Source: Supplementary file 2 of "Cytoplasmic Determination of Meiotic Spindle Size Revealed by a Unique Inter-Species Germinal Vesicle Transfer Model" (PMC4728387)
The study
The authors exchange the germinal vesicle (GV, the large nucleus of an immature oocyte) between mouse and pig oocytes, to ask whether nucleus or cytoplasm sets meiotic spindle size and the timing of maturation.

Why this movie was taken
It illustrates one step of the method, the attempt to remove the GV from a GV-stage mouse oocyte (ICR females, 6-8 weeks old). A slit has been cut in the zona pellucida beforehand with a sharp glass needle. The oocyte is in M2 medium with milrinone (keeps it at the GV stage), cytochalasin B and demecolcine. A holding pipette is used together with a blunt-tip micropipette of about 20 µm inner diameter, which was rinsed in PVP and loaded with mineral oil droplets. Single panel, transmitted light, no fluorescent marker mentioned. Mouse oocytes are about 70-80 µm across. No scale bar or clock; frame interval and playback speed are not stated. The step is identified from the text and file order; the frames carry no labels.

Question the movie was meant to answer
How is the blunt micropipette used on the oocyte, and what happens to the oocyte and its contents during the manipulation?

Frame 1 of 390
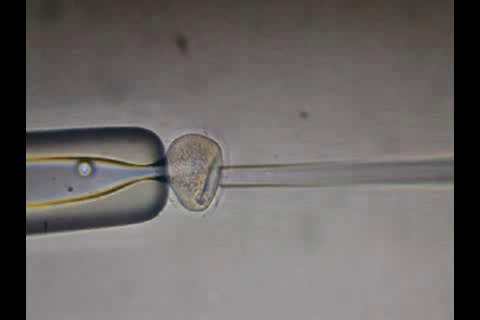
The subject is a fully grown mouse oocyte arrested in prophase I, its chromosomes still enclosed in the germinal vesicle (GV). Arrest normally depends on high cAMP, which restrains CDK1; milrinone maintains it by blocking PDE3A, so the nuclear envelope should stay intact during surgery. An actin-rich cortex gives the oocyte its stiffness and the zona pellucida encases it. Cytochalasin B weakens that cortex and demecolcine depolymerises microtubules, so the cell should yield to suction and its membrane should stretch and reseal rather than tear. The manipulation tests whether the GV can be drawn out through the zona slit while the cytoplast survives, the step needed to ask later whether nucleus or cytoplasm sets spindle size and timing.

At this moment the oocyte is already under mechanical load. Held by suction on one side and met by the blunt pipette on the other, it is shortened along the pipette axis and bulges across it, as a softened cell would. An oblique, sharp-edged crease beside the pipette is probably indented or folded surface near the slit, though a zona edge is possible. The cytoplasm is granular and appears contained, with none visibly inside the pipette. I cannot identify the GV with confidence, so its position remains open.

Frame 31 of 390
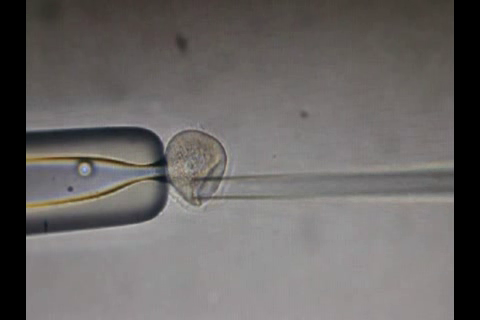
The oocyte yields like a soft, fluid-filled body whose contents can be pushed aside without visible escape. As the blunt pipette slides along its flank, granular cytoplasm is squeezed into a small lobe joined to the main body by a narrow neck. When the pipette moves back toward the middle, the lobe shrinks and the cell regains a broader, teardrop-like outline, still pinched beside the tip. Cytochalasin B probably permits this flow by weakening cortical actin, while the elastic zona and membrane tension may help restore the shape; there is no untreated oocyte for comparison.

While the cell is squeezed, its nucleus comes into focus in the main lobe: a ring about half the bore wide (roughly 10 µm) inside a paler, granule-poor halo. Undisturbed mouse oocytes in the companion movie of the zona cut show the same pattern, so this is very probably the nucleolus within the GV. It stays in the main lobe and blurs again as the pipette returns. The crease shifts with the pipette, favouring an indentation over a fixed zona edge. The tip now overlaps the oocyte, perhaps seeking the slit, but overlap does not prove entry. Nothing is drawn up the pipette.

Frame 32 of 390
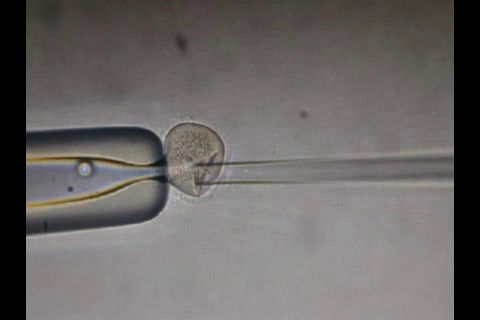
The oocyte is now partly carried along by the blunt pipette as well as deformed by it. As the tip sweeps sideways toward the main lobe, the whole cell shifts the same way by roughly half that distance, while suction keeps its opposite side against the holding pipette. This coupling suggests that the tip is lodged in the zona slit or pressed firmly into the surface; friction against the outside of the zona could do the same.

The pinched corner widens as cytoplasm redistributes around the tip, and the single crease becomes several folds across the pipette mouth. That fits slack membrane over a weakened cortex, buckling rather than tearing. The nucleolus-like ring is only faint now, in the larger lobe beside the tip, so the nucleus has not been displaced far. A smoother-looking zone between the tip and the holding pipette lies in line with the holder's bore and is probably light from it rather than the GV. No cytoplasm or nucleus is visibly moving up the pipette.

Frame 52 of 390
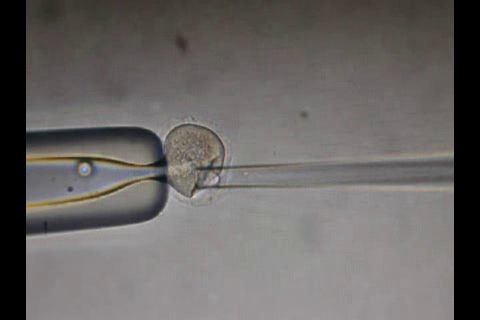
The oocyte is now being indented by a pipette that has probably passed through the zona slit into the perivitelline space. The cell edge draws back around the tip into a sharp notch, and clear space opens between it and the faint zona outline, which now rounds out beyond the notch. The pipette slides a little away from the main lobe while that lobe hardly moves, so the tight coupling seen earlier has loosened. This fits a tip displacing soft cytoplasm inside the zona, although a pipette overlying the cell in another focal plane is not excluded.

A clear, rounded body develops at the notch beneath the pipette. It could be a membrane bleb or fold, or an oil droplet. The nucleolus-like ring stays in the main lobe just beside the tip, so this clear body is not the nucleus. Granular cytoplasm remains contained, with no nucleus visibly aspirated.

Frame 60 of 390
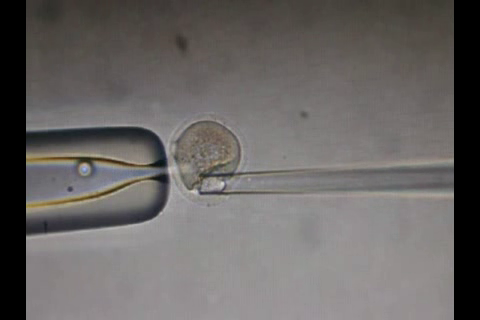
The oocyte relaxes from compression against the holding pipette while staying engaged with the operating pipette. In a quick shift it moves away from the holder and toward the blunt pipette, and its main lobe rounds out. Less holding suction or a lighter push would explain this: zona elasticity and membrane tension round up the unloaded cell even with the cortex weakened. The zona now shows as a nearly complete ring with perivitelline space inside, and the tip lies well within it, strengthening the case for entry through the slit.

The clear body now appears to fill the pipette mouth, with a smooth, rounded inner end. It barely lengthens afterward, so sustained aspiration is not evident. A pulled-in membrane bleb with few organelles is possible, as is oil or a fluid interface. It is comparable in size to a GV, but the faint ring remains in the main lobe beyond the crease, so the nucleus has probably not been captured.

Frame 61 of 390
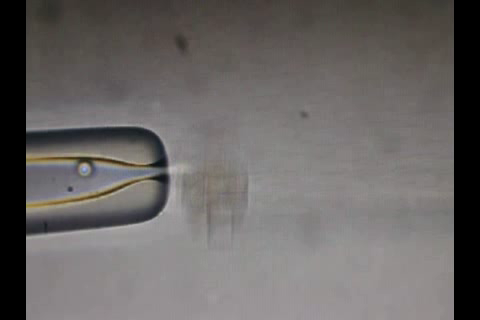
The oocyte has probably come free of the holding pipette and is being swept rapidly sideways on the operating pipette. The holder and background stay sharp, while the cell becomes a translucent streak across the pipette axis. This is probably motion blur, which would also erase the pipette's long walls, so their absence does not show withdrawal; a video edit remains possible.

Within the streak, the cell's far side and two marks matching the pipette tip and the inner end of the clear body have moved away from the holder by about the same amount and kept their spacing. That suggests cell, tip and clear body move as one unit, as expected if the tip is caught through the zona slit. The tough zona would carry the load, sparing the softened oocyte. Release of holding suction would explain the detachment and fits the earlier relaxation. One blurred frame cannot distinguish a single sweep from shaking, or show whether the membrane and GV remain intact.

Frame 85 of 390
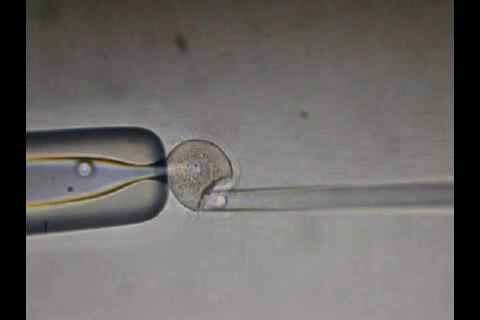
The oocyte has travelled freely on the operating pipette and is now seated back against the holding pipette. It first hung clear of the holder, was then carried up beside it in short sweeps, and was finally brought to the holder's mouth, probably recaptured by suction. This confirms the detachment and supports a tip caught through the zona slit, since the zona, cell and pipette stayed together without a second support. The operator was probably testing the engagement or reorienting the cell. The main body kept its smooth outline without visible leakage, so the weakened cortex tolerated the handling.

While the cell hung free, the clear body's inner edge ran on from the curved cell or zona outline. It may therefore partly be a cell fold or perivitelline space seen through the glass, although its rounded end now resembles a bleb or droplet again. With the cell in better focus, a ring-like spot about the size of a nucleolus lies near its centre and moved with it, suggesting that the GV remains inside.

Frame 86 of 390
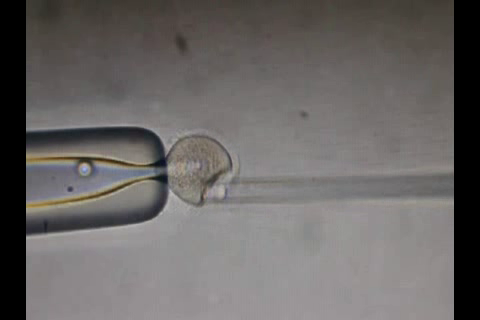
The oocyte is again partly dragged by the operating pipette, but now against the grip of the holder. The tip shifts sideways toward the middle of the cell, and the main body follows by roughly half that distance while its opposite side stays against the holder. This suggests that holding suction anchors the zona, and the soft cell takes up the rest by deforming: the notch edge sharpens, and the cytoplasm beyond the tip forms a more pointed corner. The cell outline stays continuous and the granules contained, as expected if cytochalasin B has left a compliant cortex under intact membrane.

The clear body travels with the pipette and keeps its position along the bore, so it is carried rather than drawn in further. That fits an oil droplet or a bleb held at the mouth. The pipette walls and the cell interior are blurred, probably by motion, so neither tip depth nor the nucleolus can be followed in this step. Nothing passes up the bore to suggest GV capture.

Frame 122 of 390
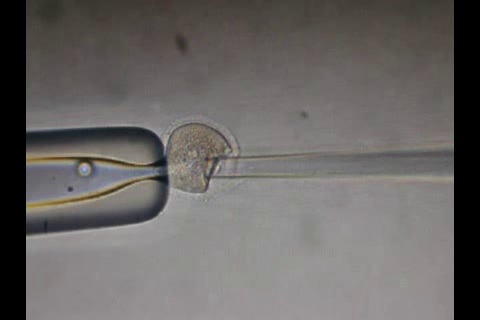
The oocyte's cortex is now being pushed inward toward the probable nucleus, which still has not been captured. The blunt tip moves up to mid-cell, advances, and then holds nearly still. The granular cytoplasm folds around it into a deep, square-ended notch with a lobe on either side, and the zona ring stays round outside. The notch persists while the tip is parked, as expected of a cortex weakened by cytochalasin B, though the glass alone could hold it open. The ring-like spot, probably the nucleolus, sharpens just ahead of the tip, so the operator is probably aligning the mouth with the GV; I cannot trace a nuclear envelope.

The clear body stays behind the tip, then quickly fades while the pipette is still. A pressure change moving fluid or oil, or a bleb flattening, could do this. With the nucleolus-like spot still inside the cell, the body is unlikely to have been the GV. By the end the notch edge is more oblique and the tip less distinct, suggesting slight withdrawal or a focus shift. No granules are visibly flowing up the bore.

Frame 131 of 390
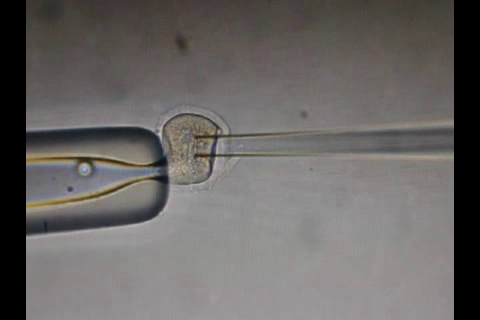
The oocyte folds less sharply around the pipette as the tip pushes deeper, bringing the mouth almost against the probable nucleus. The tip first sweeps sideways, and the cell body follows by less than half that distance, still anchored by the holder. It then advances slowly toward the holder. The cytoplasm flows back around the glass, turning the oblique notch into a shallow waist, so the oocyte becomes barrel-shaped inside a still-rounded zona. This rapid reshaping fits a cytochalasin-softened cortex.

The tip walls are now crisp among the granules, while the cell edge runs across them farther back. The membrane is probably pushed in as a sleeve around the tip, although a pipette pressing from above or below would look similar; penetration is not shown. The nucleolus-like spot comes to lie just ahead of the mouth, then becomes indistinct, perhaps hidden by the tip or by granules. That supports alignment with the GV. The slight withdrawal I suggested last time has not continued, and neither nucleus nor cytoplasm visibly travels up the bore.

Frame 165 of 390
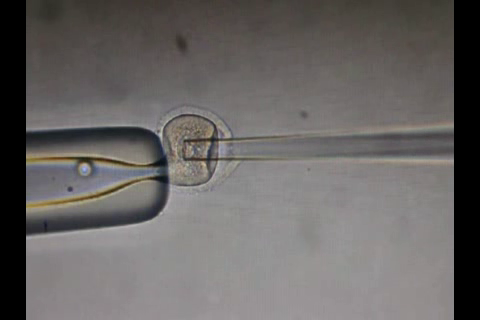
The oocyte now seems to be letting material into the pipette, very slowly. The blunt tip advances by roughly half its bore past the middle of the cell, mostly early, and reaches the place where the nucleolus-like spot was last seen. It then nearly stops. While it is parked, a rounded boundary just inside the mouth creeps up the bore, with a small bright dot ahead of it. The granular cytoplasm beside the glass stays still, so this is flow into the mouth rather than texture seen through it. Gentle suction would cause it; mineral oil loaded in such pipettes is used to control fluid flow (PMC5767640).

The cell's far side stays against the holder while its outline becomes fuller and the zona remains round. A cortex softened by cytochalasin B would let the membrane fold around the glass as a sleeve. The persistent crease where the pipette crosses the cell edge fits this, though a tip that has pierced the cell is not excluded. The entering material could be the GV with a pocket of membrane, or cytoplasm; no nuclear envelope can be traced, so capture is still unproven.

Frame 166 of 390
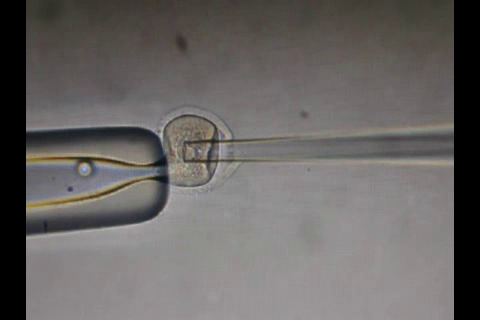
The oocyte barely changes over this single-frame step, in which the operating pipette makes a small sideways move with no clear advance. The cell body follows only slightly and keeps its far side against the holder, so the soft cytoplasm again takes up most of the displacement around the glass, as expected with cortical actin weakened by cytochalasin B. The crease where the pipette crosses the cell edge persists, and the outline stays smooth, with no granules escaping.

The zona edge beside the shaft looks a little more distinct on the side the pipette moved away from. The shaft may be pulling on the slit margin there, though a small focus change would look the same.

The rounded boundary just inside the mouth and the bright dot ahead of it look crisper and stay with the pipette. One frame is too short to show whether they are still creeping up the bore, and whether they belong to the GV remains open.

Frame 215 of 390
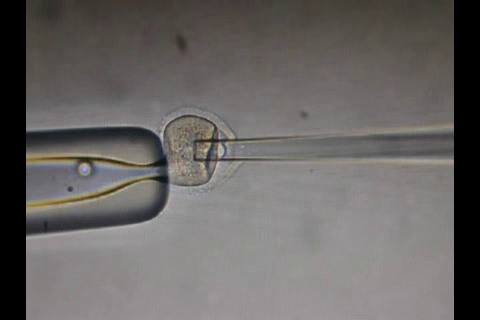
The oocyte keeps yielding material to gentle suction, and still does so when the blunt pipette slips partly back out. At first the tip is parked and the rounded boundary inside the mouth creeps on by about a quarter of the bore, while the cytoplasm beside it stays still. A faint arc also outlines something rounded just outside the mouth, so a body may straddle the opening.

The tip then retreats by roughly half its bore, shifts slightly sideways and parks. The cell body barely follows and keeps its outline and granules, and the zona is drawn into a blunter peak around the shaft, as if the slit margin grips it. During the retreat a similar rounded boundary appears beneath the cell's folded edge. It then emerges beyond that edge as a clear dome that lengthens while the tip is still. It is probably the same front, carried out with the glass, although blur breaks the track. A bleb of membrane continuous with the material in the mouth explains it better than a free oil droplet.

A pale rounded feature ahead of the mouth could be the nucleolus, but the nuclear envelope is untraceable.

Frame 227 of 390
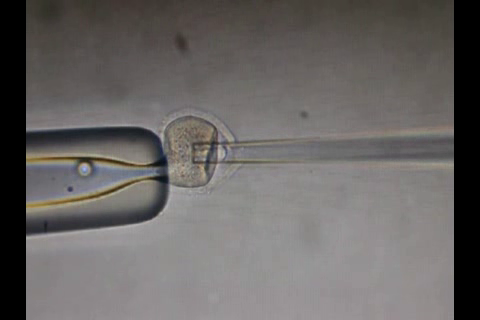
The oocyte is still giving material to the blunt pipette, but only just. The pipette is nearly motionless for about the first half of the interval, then slides sideways by a small fraction of its bore, with at most a slight advance. The cell body follows by less than half that distance while its far side stays against the holder, so the slack, cytochalasin-treated cortex again absorbs much of the movement. Its outline and granules remain contained.

The clear dome outside the cell edge lengthens by about a tenth of the bore while the tip does not retreat, a continuation of its earlier slow growth. A small bright dot lies just ahead of its rounded end, as one did ahead of the boundary seen deeper in the cell, which supports a single front moving outward.

The rounded feature ahead of the mouth becomes hard to make out, and bright lines appear just inside the mouth. These could mark nuclear or membrane entry, but the pipette optics also change slightly, so granules or folds seen through the glass are possible.

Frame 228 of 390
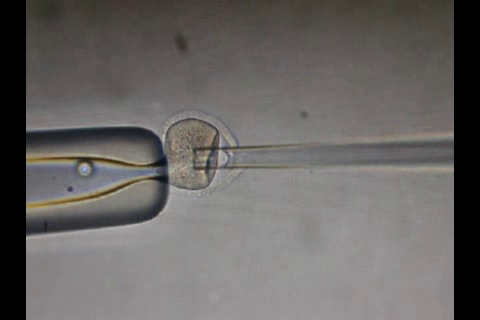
The oocyte is again tugged sideways and takes up most of the pull by deforming. In this single-frame step the pipette jumps by roughly a third of its bore across the cell, with almost no advance. The cell body follows by less than half that distance and stays seated at the holder. The zona peak around the shaft moves further than the cell body, nearly keeping up with the glass. That fits a shaft gripped at the slit margin, while the cytochalasin-softened cell lags inside.

The clear dome outside the cell edge travels with the shaft and looks slightly longer and more pointed. A soft, membrane-bounded front under gentle suction would do this more readily than a round oil droplet, though a zona fold seen through the glass could look similar. The bright lines inside the mouth stay close to it; one frame is too short to say whether they belong to an entering nucleus. Granules remain contained.

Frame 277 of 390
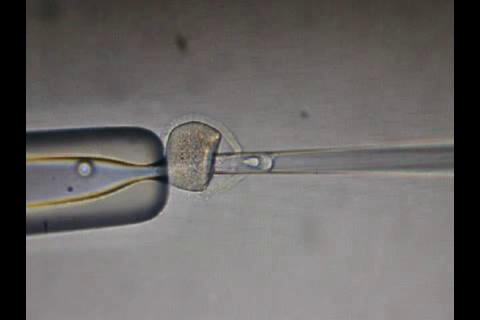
The oocyte is now giving up a clear column that probably carries its nucleus. The slow creep continues while the tip is parked, and the column keeps growing as the tip backs out to the cell edge, gaining more than one bore width relative to the glass. Its rounded end moves farther than the pipette, so withdrawal alone cannot explain the change.

A bright feature passes beneath the folded cell edge, emerges on the far side and draws out from a disc to a teardrop as it rides behind the rounded front. It comes from the cell side, which argues against an oil droplet already in the bore, and it is close in size to the ring seen earlier in the cell. In the companion movie of karyoplast injection, the bright spot inside a mouse karyoplast passes into a similar pipette and then looks just like this behind a rounded front. This is therefore probably the nucleolus, inside a GV squeezed to the width of the bore; no nuclear envelope is clear.

The granular cytoplasm stays behind with a smooth, slightly concave face, and the body hardly shrinks. No leakage is visible. I cannot see whether a membrane stalk still joins the column to the cell.

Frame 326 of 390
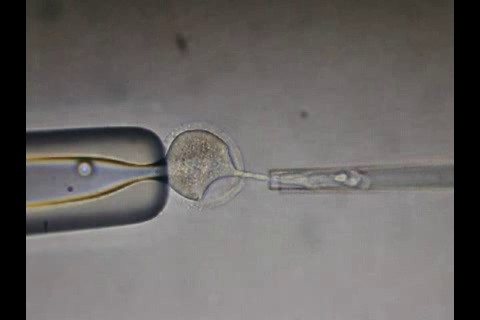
The oocyte is now being drawn out into a membrane-bounded column that stays joined to it by a thin bridge, which answers my question about a stalk. First the concave face is pulled into a cone toward the mouth and the column lengthens quickly. Once the tip leaves the zona, the column stops growing and slips back slightly in the bore, as if suction eases or tension pulls it. Further withdrawal then mainly stretches the bridge. The bridge crosses the zona at one point, probably the slit, while the zona stays round and holds back the cell body.

Weak cortical actin under cytochalasin B would let membrane and cytoplasm flow into this thread instead of tearing. A continuous column makes an isolated oil droplet unlikely. Inside the glass the column now shows distinct parts: a pale stalk at the mouth, then a smooth oval zone with a rounded rear boundary, then the bright feature and a rounded cap. The oval with its bright body fits a GV with its nucleolus, packed into the bore with little cytoplasm. The boundary may be the nuclear envelope, but a fold of plasma membrane could look alike. The bridge remains unbroken, so separation is incomplete.

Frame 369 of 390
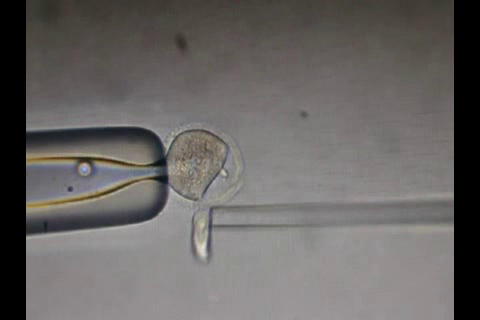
The oocyte has now split into two separate bodies, with no visible leakage from either. The bridge thins to a filament between two small swellings and parts early in the interval. The stub left on the cell then shortens slowly, slipping back through the slit until only a small peg projects into the perivitelline space. Membrane tension probably pulls it in, while the flattened cell face, which lingers, fits a cortex weakened by cytochalasin B. Both ends seem to have pinched closed and resealed, as expected of a fluid membrane drawn into a thread.

The operator carries the fragment away, expels it and brings it back beside the zona, still clinging to the tip. It stays sausage-shaped once outside the glass, which a free oil droplet would not do, so it is a membrane-bounded piece of cell. Soon after expulsion it shows a round pale spot near its attached end, about nucleolus size. That is where the bright body should lie, since it had been deepest in the bore and would come out last. A karyoplast containing the GV is therefore likely. The brighter free end is probably light bent by the rounded surface. No nuclear envelope is clear, so enucleation is well supported but not proven.

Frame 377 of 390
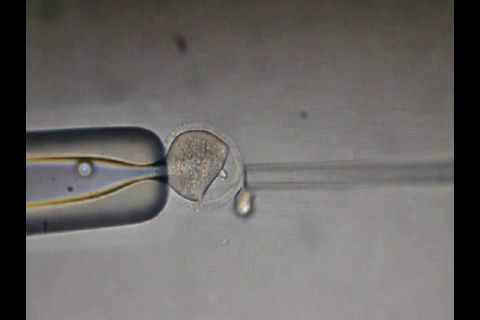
The excised piece of oocyte changes outline as it is swept around the zona and has probably shed a small fragment. The sausage comes to look like a compact oval, and a speck appears close to where its free end had been and stays behind in the medium. Shear of the sweep could have pinched off a vesicle, although a particle drifting into view is possible. The shorter outline may mean that membrane tension is rounding up a piece with little cortical actin. The pipette loses focus at the same time, however, so the piece may simply be tilted out of the plane. Partial rupture with loss of fluid is also possible, and my statement that neither piece leaked cannot be extended to this step.

The piece clings to the corner of the glass rim, which now presses near the zona by the probable slit; the operator may be aiming to return it beneath the zona. A disc-like inner spot is visible partway through the sweep, as a nucleolus would be, but merges with the bright interior by the end; no nuclear envelope is distinct. The remaining cell hardly changes, keeping its flattened face, small peg and contained granules, which supports a resealed membrane.

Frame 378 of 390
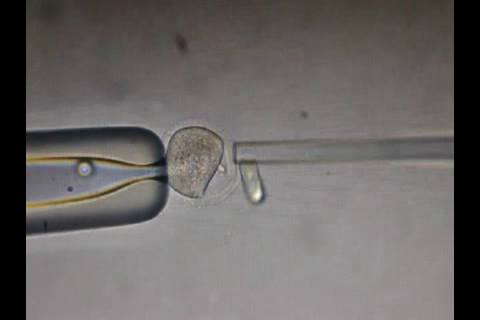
The excised piece of oocyte is a sausage again, so the compact oval was temporary. In this single-frame step the pipette moves sideways by more than its own bore, while the free end of the piece lags and its attached end stays against the outside of the glass just behind the mouth. The piece either stretches between them or swings from a tilted to a side-on view. Either way, the regained length favours tilt over rounding up or loss of fluid. Its near-uniform width, close to that of the bore, fits a slack membrane with little cortical actin keeping its moulded shape.

The tip now presses the zona closer to the cell, and the cell and its peg shift a little with the pipette, so the zona passes on some load. The cell stays smooth and granular, with no visible leak. The piece is clear and granule-poor, with a faint inner patch nearer its attached end and a brighter free end. That suits a GV karyoplast better than an empty bleb, but neither nucleolus nor nuclear envelope is distinct in this view.

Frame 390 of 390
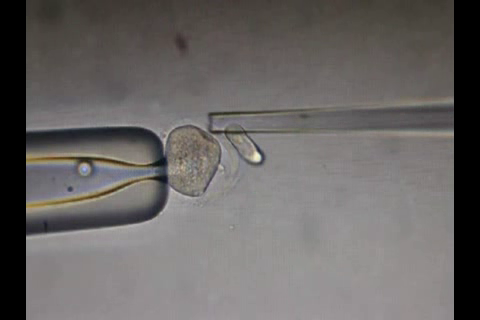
The excised piece of oocyte still clings to the operating pipette by its outer wall. As the tip sweeps sideways and then advances past the piece, the free end swings out and the attached end comes to lie well behind the mouth. Adhesion to the glass, or a thread to the zona, could hold it there. Both ends now look rounded, as expected of a resealed, membrane-bounded capsule, and the persistent sausage shape fits weakened cortical actin. In the sharpest views a small oval spot lies inside it near the attached end, a plausible nucleolus.

The remaining oocyte yields locally where the tip presses the zona: its near shoulder flattens while the peg and contained granules remain, without visible leakage. No nucleolus-like ring can be made out in its cytoplasm. The operator is probably repositioning the piece or seeking the slit, but it has not been returned beneath the zona. The movie ends with two apparently intact bodies. A GV karyoplast is the likely product, although without a DNA stain or a distinct nuclear envelope, complete enucleation remains unproven.

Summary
With no clock, times are frame numbers. A prophase-arrested oocyte has a granular cytoplasm, a GV with a large nucleolus, a contractile actin cortex and an elastic zona. Cytochalasin B should weaken the cortex, letting membrane flow and reseal. The zona stayed round over a cell that folded around glass. In frames 1–60 the cell was squeezed and notched, its nucleolus showing as a ring at about 10–22, then rounded out when unloaded. It left the holder at 61 and was reseated by 85. By 122–165 the blunt tip had pushed to the nucleus, and from about 144 a rounded front crept slowly up the bore. The tip partly retreated by 215 while a clear dome, probably the same front, kept lengthening. Between 228 and 277 a clear column with a bright, nucleolus-like body moved up the bore. By 326 it was joined to the cell by a thin bridge through the zona, probably at the slit. The bridge parted between 326 and 334 without visible leakage. The piece was expelled, probably shed a speck, and lay sausage-shaped outside the zona at 390, beside a granular cell that seemed intact.

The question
Largely answered. The movie shows how the pipette is used: it presses into the softened cell until its mouth meets the nucleus (122–165), draws out a membrane-bounded column slowly (144–277), then pulls back until the connecting bridge stretches and breaks (326–334). Suction is inferred because the front advances while the tip is parked and the cytoplasm beside it is still; entry through the slit is probable rather than proven. The oocyte folds, yields a clear piece and keeps its granular cytoplasm, with no visible leakage (390). The piece probably holds the GV: a bright body passes from the cell into the column, and a nucleolus-sized spot is seen in the expelled piece (356–361). Mouse karyoplasts in the companion injection movie look alike inside and outside the glass. Without a DNA stain or a clear nuclear envelope, complete removal is not proven. The movie does not test viability or, after the excursion outside, return of the piece beneath the zona.

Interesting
1. The piece is clear although the cell is granular (277–390). A GV with little cytoplasm would explain this; the bright body matches the nucleolus in size and arrives from the cell side. Moderate to high confidence in the contrast and origin, moderate in the identity. Cytochalasin B can gather mitochondria toward the nucleus in mouse oocytes (PMC9648687), so clear does not mean free of cytoplasm. DNA, lamin and mitochondrial dyes on both bodies would decide.

2. The cell rounded out quickly by 60, yet its face stayed flattened and its peg persisted from 369 to 390. Loss of membrane, volume or nucleus may reduce tension, though pressure from the tip contributes late on. Moderate confidence in the difference, low in the cause. Micropipette aspiration before and after surgery, and after cytochalasin washout, would test it.

3. The bridge thinned to a filament and parted with no visible leak, and the piece may later have shed a speck. Stretched membrane may pinch and reseal without an actin ring. Moderate confidence; small leaks would be invisible. Propidium iodide, a membrane dye and calcium-free medium would test resealing and its calcium dependence.

